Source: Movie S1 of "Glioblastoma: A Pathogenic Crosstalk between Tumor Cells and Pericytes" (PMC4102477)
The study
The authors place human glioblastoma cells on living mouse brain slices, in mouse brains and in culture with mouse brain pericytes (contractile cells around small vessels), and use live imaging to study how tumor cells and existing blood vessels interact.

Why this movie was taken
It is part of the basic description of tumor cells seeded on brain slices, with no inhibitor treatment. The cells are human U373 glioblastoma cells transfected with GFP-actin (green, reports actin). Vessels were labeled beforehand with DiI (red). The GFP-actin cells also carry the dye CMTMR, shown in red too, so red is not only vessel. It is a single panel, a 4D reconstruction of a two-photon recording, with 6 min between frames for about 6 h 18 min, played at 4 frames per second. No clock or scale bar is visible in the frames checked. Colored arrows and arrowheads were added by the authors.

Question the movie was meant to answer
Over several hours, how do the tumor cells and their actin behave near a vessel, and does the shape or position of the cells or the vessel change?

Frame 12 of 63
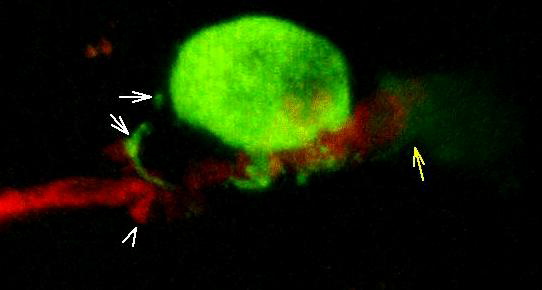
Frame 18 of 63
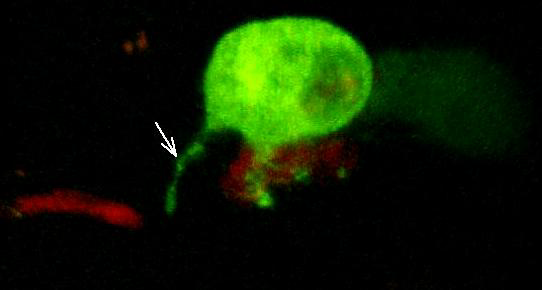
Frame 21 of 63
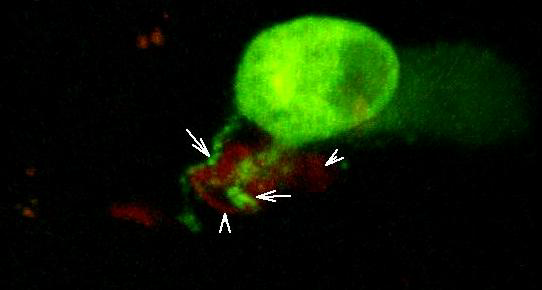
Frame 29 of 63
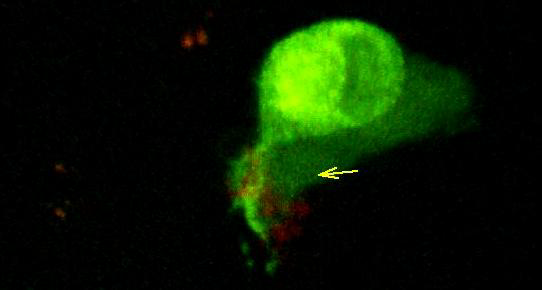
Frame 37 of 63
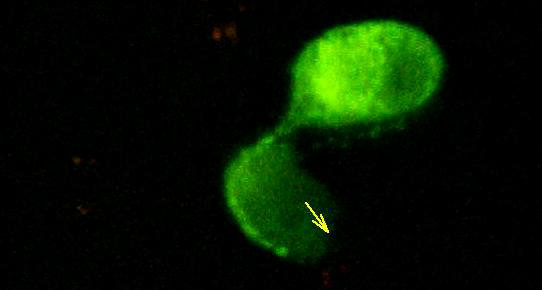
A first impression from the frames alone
A dim GFP compartment appears where the DiI loop recedes, passes beneath the bright body and takes over the vessel-side position. The dim area is barely detectable at first. It becomes clear while the DiI loop shrinks toward the body, then empties on that side and fills out around the stalk. Its GFP is smooth and much dimmer than the body's, it shows no obvious nucleus, and it gains a bright actin margin only on its convex side. One reading is a single cell moving much of its cytoplasm around its own body. Others are a second weakly expressing tumor cell that takes over the vessel site, or a host perivascular cell that has received diluted GFP-actin by fusion or transfer. The third is the most novel and the least supported. Depth change could also explain the first appearance.

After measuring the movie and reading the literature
Second dim tumor cell passes the first
In one movie, a faint green, cell-sized partner that begins behind a bright brain tumor cell slides beneath it and settles at the blood-vessel site, joined to it by a beaded bridge; the authors already describe it as a second cooperating tumor cell, though its identity was not tested here.

What cannot be settled comes first: whether the dim mass is a human cell with its own nucleus needs a nuclear or host marker, or the original stack, and neither is available. The test I could run found no nucleus. A body-like nucleus implanted in the sheet was recovered in 54 of 55 trials, yet the sheet itself showed none in 11 of 11 arrow-free frames; a fainter one could be missed (30 of 55 and 5 of 55 at weaker contrast).

The observation itself is real, in one event. A faint streak joined to the bright tumor cell by a beaded thread is present from frame 1. A smooth sheet grows there from about frame 5 and levels off by about frame 17. Between frames 27 and 33 (36 min) its right-hand part falls from 10,867 px to nothing while the part below the body fills out. The image drifts, so I measured against static debris: the sheet's edge moves 147 px, the body centre 13 px. It is displacement past a nearly stationary cell.

What is the sheet? I favour a second, weakly labelled or deeper U373 cell (about 73%). At frames 8-16 green drops to a dark gap between sheet and body in nearly all rows sampled (9 or 10 of 10), leaving a thin thread as the visible link. Later it is cell-sized, narrows into a retraction-like fiber behind and bears actin on its convex margin. Against it stand the missing nucleus, the lack of any gap from frame 19 on, and a summed green too variable to show that nothing flowed in. A stalked lobe of the bright cell or a host cell filled with tumor actin is therefore not excluded. The red dye cannot decide. The paper's own examples of transfer to host cells look granular or spotty, unlike this fill.

The source paper already reports the event. Its legend calls the mass 'another GFP-actin-cell' with an initial bridge, coalescence of the second cell's leading edge and a final bridge with reverse bead flow. Its text and Fig. 1C-F describe the lagging cell moving the bent segment ahead of the first, and draw a nucleus in cell 2. Figs. 2, 3, S1 and S8 show no second example.

One residue is not in the passages read: the fan brightens late (60 to 91, or 67 to 91 from an earlier baseline) while the body fades. Flow through the bridge, thickening or depth would all fit. This is a real, already described event, of low interest as a new finding.

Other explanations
1. One cell moving its own cytoplasm around its body, about 12%. For: no nucleus found; no gap from f19; summed green varies; bridge at start and end. Against: the dark gap at f8-16 leaves only a thin thread between them, and the mass is already cell-sized and far dimmer than the body. It would have to be a nucleus-free lobe on a thin stalk.
2. Host perivascular cell carrying tumor GFP-actin, about 8%. For: its place beyond the vessel loop; the sheet's lower red at equal green at f18 (1.4 against 3.6 at green 30-45); Fig. 2B reports GFP-actin within a labelled pericyte in this system. Against: red at the bright body's rim is contaminated by blur and video chroma and converges as the body dims, so the dye cannot decide; in S2 the transfer is a few granules and in Fig. 2B small spots, unlike this smooth fill. No host marker here.
3. Depth or rendering change only, about 7%. For: gradual onset; two debris groups change their x separation from 120 to 171 px between f21 and f63, so the view tilts or the tissue deforms. Against: debris moves smoothly over f27-33 while the sheet's edge moves 147 px relative to it. Depth probably explains much of the first brightening, not the passage.

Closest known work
PMC4102477 (opened; source paper, nearest): the same movie and event, explained as two cooperating tumor cells. Left as new: only measurements (gap at f8-16, no nucleus found, late fan brightening), not a new phenomenon. PMC6818150 (passages opened): GFP-actin U251 cells migrating along vessels in mouse brain slices; same assay and route, no partner crossing in the passages read. PMC8282675 (passages opened): nanotubes carrying mitochondria from U87 cells to astrocytes in culture; thin-bridge transfer, not a moving cell-sized mass. PMC5602046, PMC4924994, PMC6173884, PMC10598779 (titles and openings only): perivascular invasion or nanotubes in brain tumors.

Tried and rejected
First debris tracker returned no positions; a second worked. A check returned no output and was rerun as a check. Red-to-green ratio as a test of tumor identity: rejected, red at a bright rim is contaminated. Conservation of green as proof of a unit moving: dropped, because the sum varies from 731k to 984k before f31 and segmentation merges at f34. Low dark-disc ratios at f17 and f19 (0.73, 0.70): beside author arrows, not taken as a nucleus. Late fan rise: the start at f44 was chosen after seeing the data and is the lowest window, which inflates it; a global gain change is unlikely since body and bridge do not rise with it.

